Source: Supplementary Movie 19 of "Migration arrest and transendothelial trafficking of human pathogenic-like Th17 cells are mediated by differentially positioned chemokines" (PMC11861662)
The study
The authors sort CD4+ T cell subgroups from the blood of healthy human donors by their surface chemokine receptors CCR6 and CCR2, perfuse them over cultured human endothelial cells in a flow chamber, and film how the T cells interact with the endothelial layer.

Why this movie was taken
It is a representative experiment from a comparison of endothelial cells activated with TNF-α alone or with TNF-α plus IFN-γ. Here a confluent monolayer of human umbilical vein endothelial cells (HUVECs) on fibronectin was treated with both cytokines for 18–20 h. The perfused T cells are the CCR6+(high)CCR2+ subgroup, with no receptor blocker stated. Single panel, greyscale transmitted light (20× DIC objective); no fluorescent marker. The protocol is 37 °C, shear stress 0.75 dyne/cm² for 4 min, then 3 dyne/cm² for 16 min. The printed clock runs from 0 to about 20 min 40 s; the file has 99 frames, so about 12.7 s apart if evenly spaced. Scale bar 50 µm.

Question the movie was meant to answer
How do these T cells behave on the doubly activated endothelial monolayer under flow, and when and where does their behaviour or appearance change?

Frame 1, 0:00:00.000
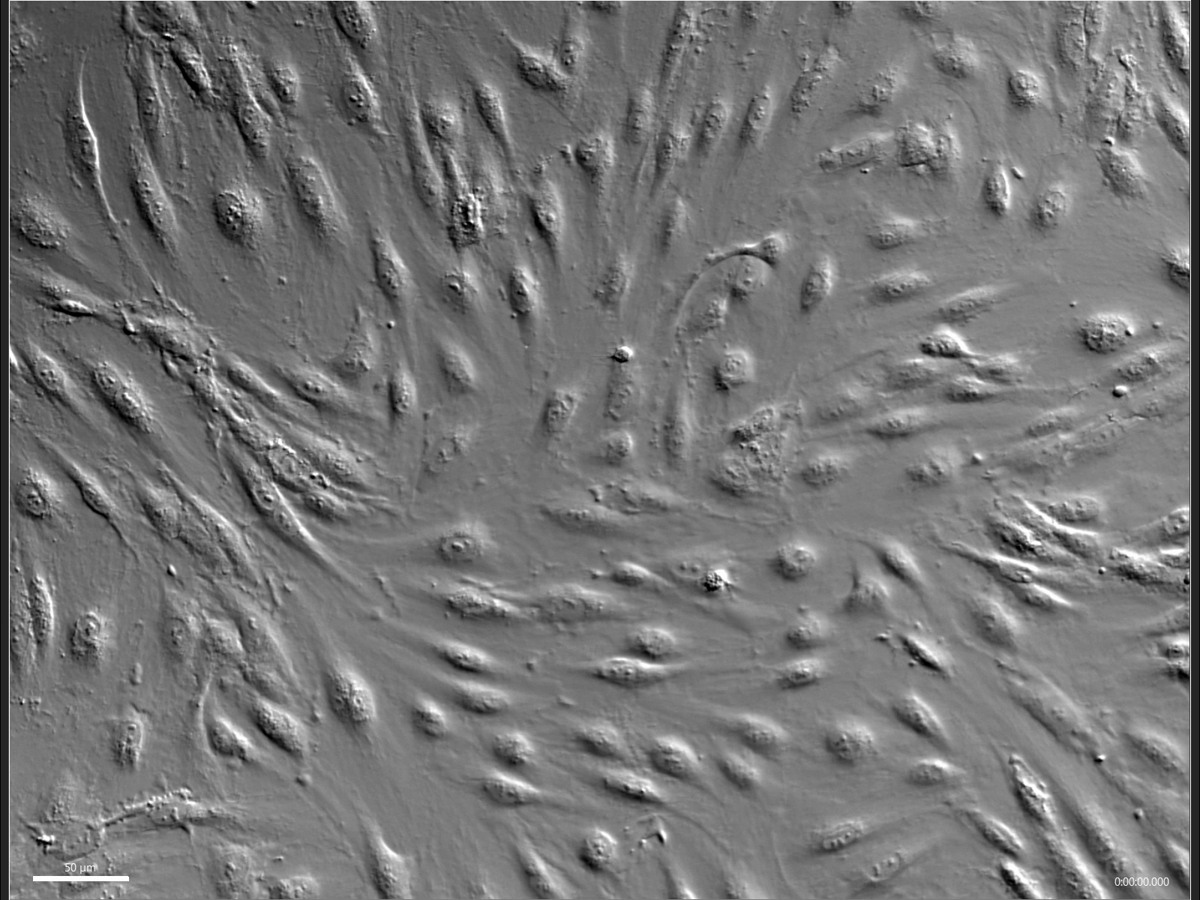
The endothelial monolayer stands in for the wall of an inflamed venule, and it has not yet visibly captured any T cells. The HUVECs form a continuous sheet, their nuclei and granular perinuclear cytoplasm standing up as mounds while the thin cell margins flatten almost out of DIC contrast. Many cells are spindle-shaped and packed into swirling, locally aligned streams, which fits 18–20 h of TNF-α plus IFN-γ, although without an untreated layer the shape cannot be credited to the cytokines.

In other work, TNF-α induces E-selectin, VCAM-1 and ICAM-1, and IFN-γ adds chemokines such as the CXCR3 ligands. A flowing T cell tethers and rolls on selectins or VCAM-1, receives a chemokine signal that activates its integrins, arrests, flattens and crawls, and may then cross the layer, often at a junction. CCR6 and CCR2 could each supply part of that signal. The low shear of the first 4 min favours capture; the later fourfold rise tests how firmly cells hold and whether they migrate.

The few small, compact refractile bodies on the layer are probably debris or dying cells, though an early-arrived lymphocyte cannot be excluded from one frame. This is therefore the baseline for judging arrivals.

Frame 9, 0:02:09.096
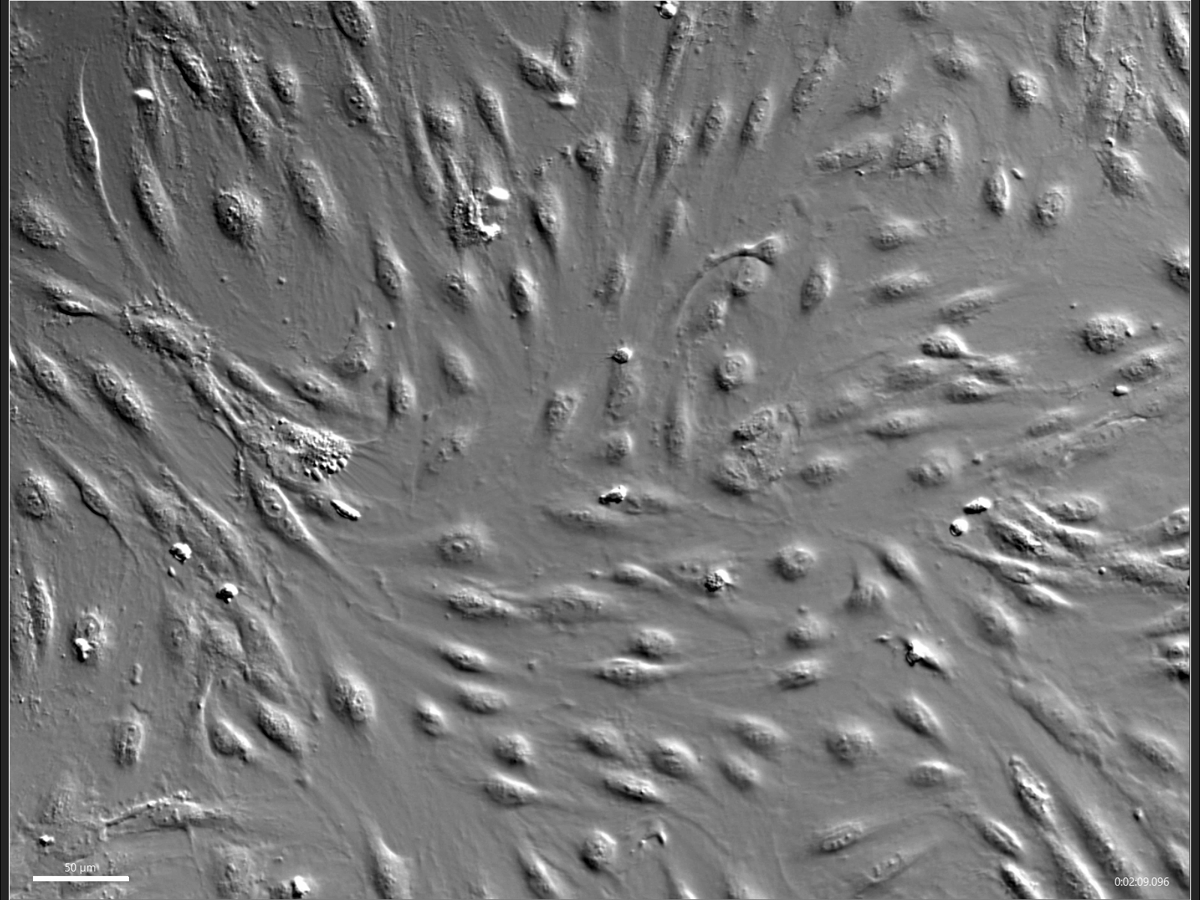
The doubly activated endothelium is now capturing T cells from the low-shear flow. The first arrivals stand out by about 50 s, and roughly ten lymphocyte-sized cells are attached by 2:09. Some smooth, bright cells appear in one frame and are gone in the next, so they pass by or tether only briefly; frames about 16 s apart cannot separate rolling from drifting. Others hold their place. One stopped on an endothelial cell near the centre has lost its smooth round outline and become irregular, and another beside the spindle-cell bundle has elongated. This fits integrin-mediated arrest followed by cytoskeletal polarisation, probably triggered by endothelial chemokines; the receptor is not shown. No T cell has clearly crossed.

Separately, an endothelial cell in that bundle contracts and blebs from about 1 min, leaving thin retraction fibres. Cytokine-sensitised apoptosis or strong actomyosin contraction is possible. A T cell sits nearby, but so fast an onset gives no evidence that it caused this.

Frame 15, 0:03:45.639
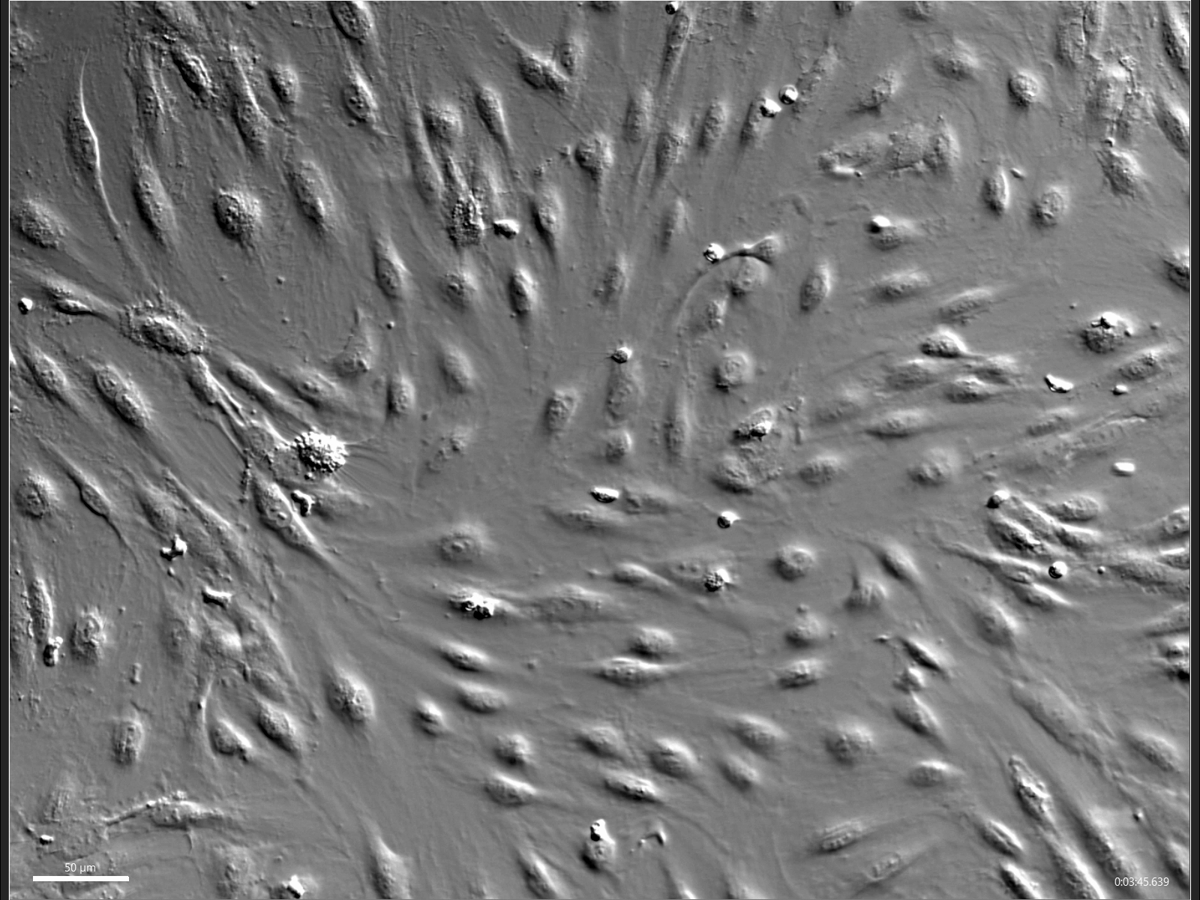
The endothelium is still recruiting at low shear, and its earliest T cells have moved from arrest to crawling. About twenty lymphocyte-sized cells now lie on the layer, though several smooth, round ones appear only at 3:45, sharp rather than flow-blurred, so they are slow but not yet proven arrested. One T cell that landed on an endothelial cell body left of centre became irregular within about half a minute, implying rapid integrin activation. The elongated T cell beside the spindle bundle shortened, reshaped and moved roughly 20 µm along that bundle, over 10 µm/min, as expected of active crawling that samples the surface for chemokine or a crossing site.

Low on the other side, an early, irregular T cell has lost much of its bright relief. It may be flattening or beginning to cross, but crawling away or detachment could look similar.

The blebbing endothelial cell has rounded into a compact ball, still tethered by fibres. This is probably apoptosis, although mitotic rounding is not excluded.

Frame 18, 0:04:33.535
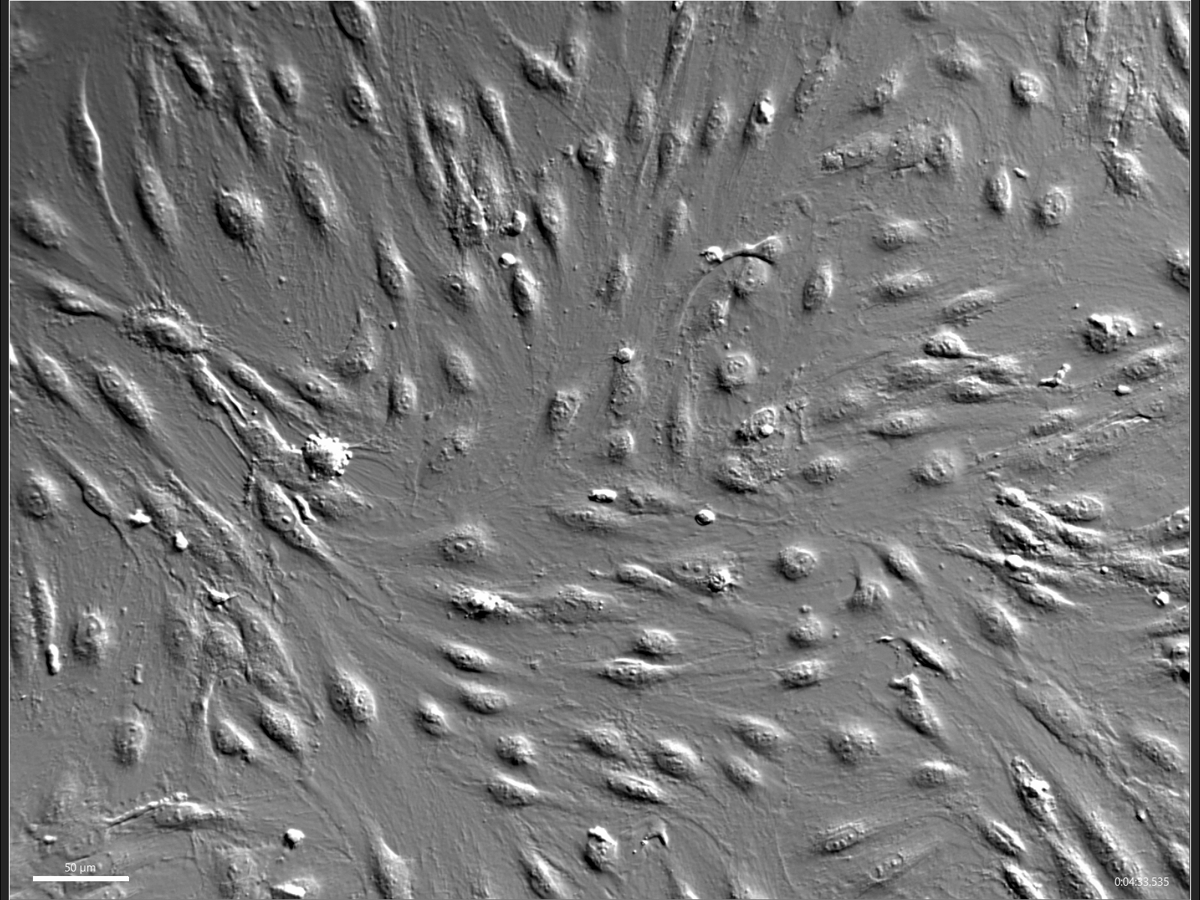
The flow is now sorting firmly held T cells from loosely tethered ones. The shear step falls due at about 4:00, and blurred streaks of fast-moving cells appear at 4:01. Several round cells first seen at 3:45 are gone by then, and one of the upper pair is lost by 4:17; some left around or before the switch, so shear may not explain every loss. Another appears beside the spindle bundle only at 4:17.

Most irregular T cells stay, as expected of integrins linked to actin. Three that settled by 4:01, including two on the left half of the layer, still hold at 4:33, so firm adhesion probably forms within tens of seconds. The T cell beside the bundle stretches along the endothelial edge, and one on the right extends a branched protrusion, suggesting active crawling or probing.

A focus shift by 4:17 sharpens the endothelial margins, so flatter-looking T cells cannot be called crossing. The rounded endothelial cell remains tethered.

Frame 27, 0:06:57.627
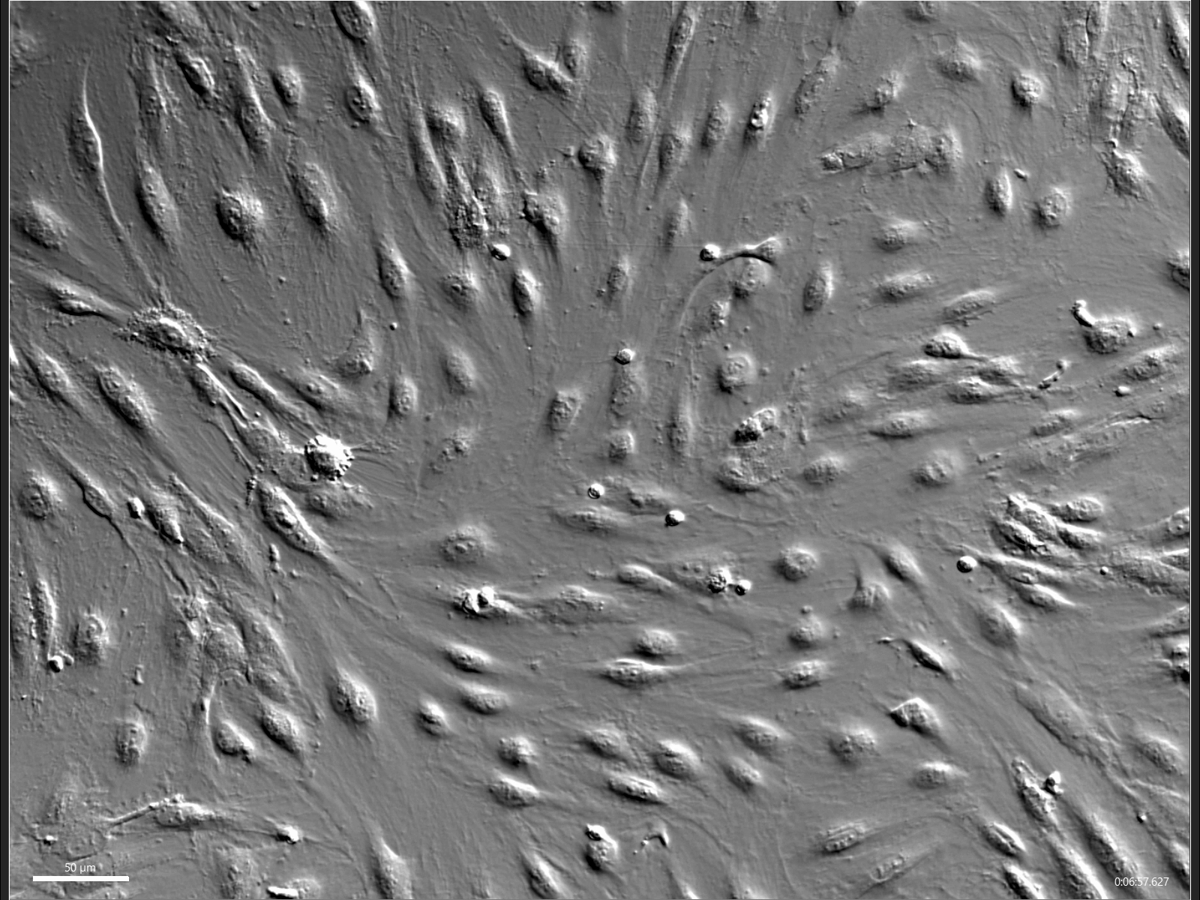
At the higher shear, some firmly held T cells now appear to begin crossing while others still roll. The T cell beside the spindle bundle gathers into a bright knob at the endothelial edge from about 4:50. This knob shrinks and is gone by about 6:09, while a low T cell outline appears within the neighbouring endothelial cell's margin, beside its nucleus. Such a transfer at one margin in roughly 80 s fits diapedesis, the anchored front entering and the cell body squeezing after it. Endothelial nuclei keep their relief, so defocus does not explain it; crossing is very probable, although surface relief cannot fix depth. An upper-left T cell similarly loses its bright body into a low, ruffled outline, and one atop an endothelial body in the lower right flattens across it; these remain weaker candidates.

One round T cell travels from the right-hand spindle bundle toward the centre, about 150 µm in 2 min. That is too fast for crawling and very slow for free flow, so it probably rolls on selectin or α4-integrin/VCAM-1 bonds. A second leaves the same bundle and nearly stops, while a central round cell creeps about 15 µm downstream. Several irregular cells are now rounder yet still attached, so polarisation may be reversible, or the cell body may be gathering above an entering front.

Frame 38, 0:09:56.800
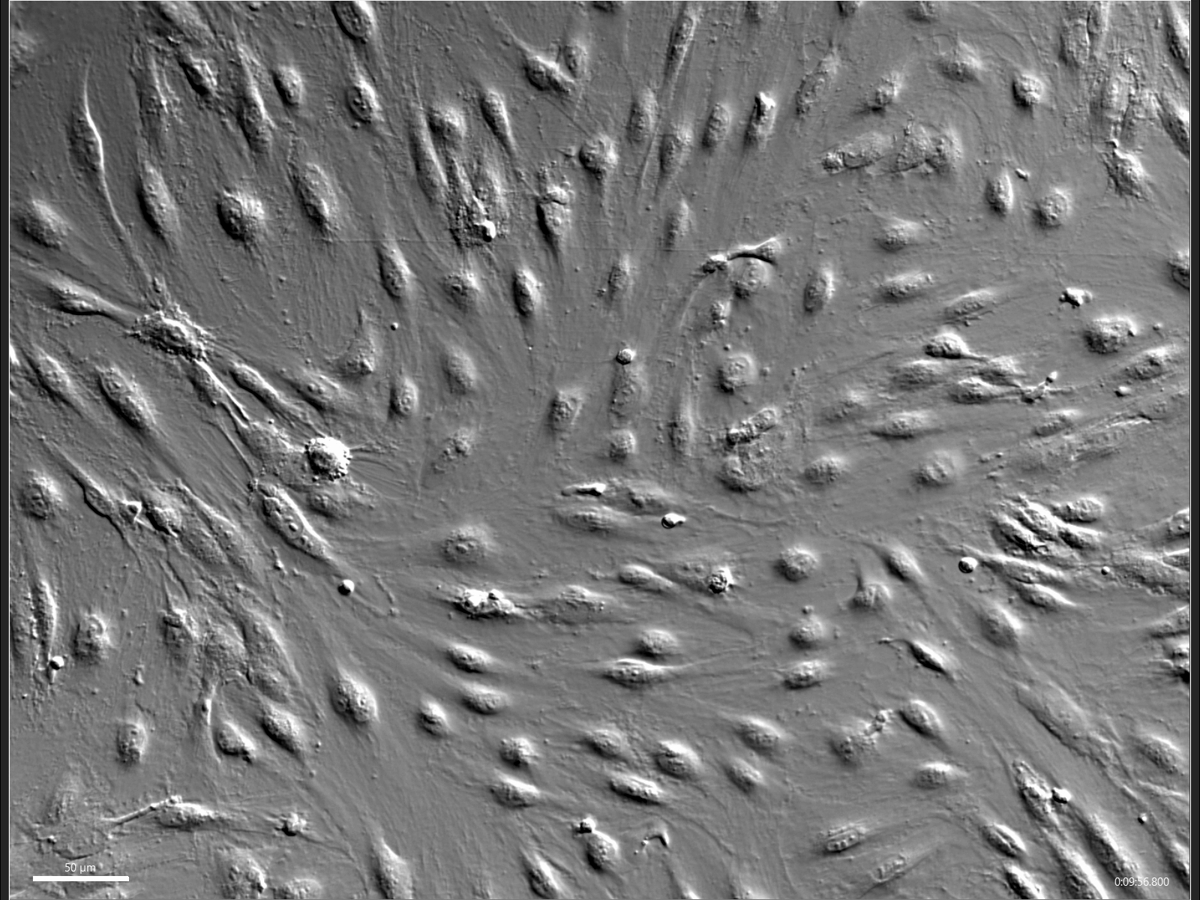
The endothelium has shifted from mainly catching T cells to holding spread, migrating ones, and the bundle T cell that probably crossed stays low. Its outline slides along inside the same endothelial cell without regaining a bright, raised body, as movement beneath the layer would look.

The central round T cell breaks symmetry and elongates, while the one on the upper-left granular endothelial cell moves onto its body and becomes irregular. This slow change after arrest fits integrin anchorage coupled to actin flow. The far-left T cell keeps a bright, round knob while a thin, low front spreads beside it, and the one left of centre begins to draw in a similar knob on its endothelial body. Both could be entering front first, with the cell body still above the layer; a spread lamella on the surface is the alternative.

The lower-right T cell flattened earlier, but it now leaves that endothelial body and crawls about 20 µm to its neighbour, so it had not settled into a crossing there.

Meanwhile one compact T cell continues downstream, covering about 200 µm at roughly 1 µm/s with pauses. It probably rolls on short-lived bonds without enough activation to arrest.

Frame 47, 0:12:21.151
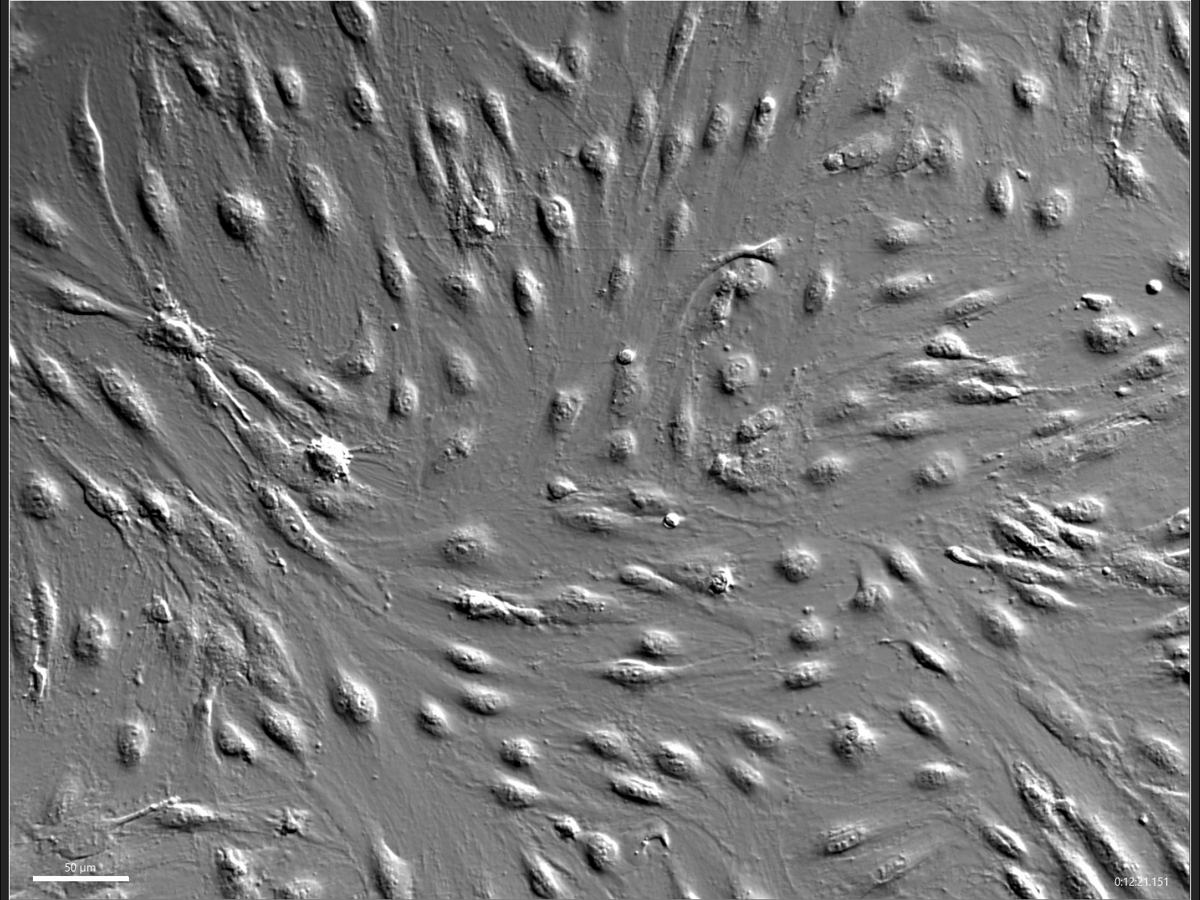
Two arrested T cells now probably cross the endothelium while others polarise and search it, and few newcomers arrive. On the endothelial body left of centre, a round knob shrinks to a dot and is gone by about 11:30, while a low outline lengthens toward the far end of that body. At the far left, the knob disappears between about 9:57 and 11:00 as the low front beside it expands. In each, the bright body drains into a low profile at one spot within one to two minutes, as diapedesis would look; depth is not measured.

The round cell at the tip of the right-hand spindle bundle holds its shape early in the interval, then quickly elongates. This shift under constant shear suggests that arrest came first and a later chemokine or integrin signal released actin-driven polarisation. Just above that bundle, the branched T cell draws in its protrusions and settles against an endothelial cell. Near the centre, an elongated cell creeps roughly 15 µm along an endothelial body and becomes more compact.

The lower-right T cell blends into an endothelial body, and an upper-central one forms a broad, rounded profile; both may lie over or under the endothelium. The compact cell left of centre leaves early, so its bonds remained labile, while a round newcomer at far right shows that capture continues.

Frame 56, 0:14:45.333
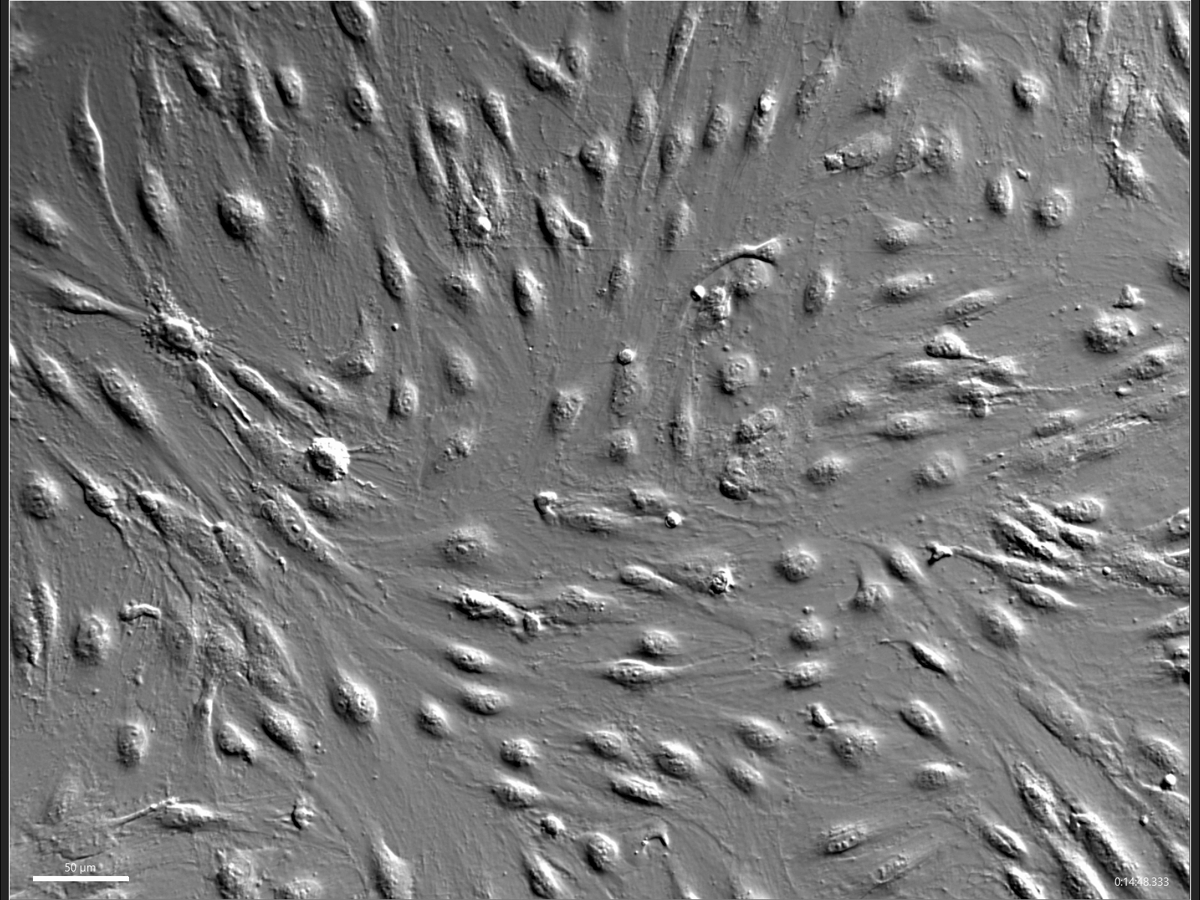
The arrested T cells are still moving, some raised and some low against the endothelium. The lower-right T cell regains a bright outline and leaves its endothelial body, and the upper-central one protrudes from the body that hid it. This weakens both as completed crossings; flattening and crawling over the surface is simpler, although movement beneath the layer is not excluded. By contrast, the T cell that lost its knob left of centre reaches the far end of its endothelial body still as a low, rimmed profile, and the bundle T cell also stays low. In other work, T cells that have crossed keep a uniformly altered contrast, whereas merely flattened ones turn bright again (phase contrast, PMC9254146), so these two remain the better candidates.

On the granular central-right endothelium, another T cell's bright relief turns mostly dark, which partial entry or a changed surface slope could produce.

The far-right newcomer covers roughly 240 µm in under 2.5 min, alternating near-pauses and bursts, so it probably rolls. Its track gives the likely flow direction. Against it, a nearby T cell creeps about 17 µm upstream, as LFA-1/ICAM-1 adhesion supports on cultured HUVECs (PMC6527389), while the bundle-tip cell extends a forked front downstream.

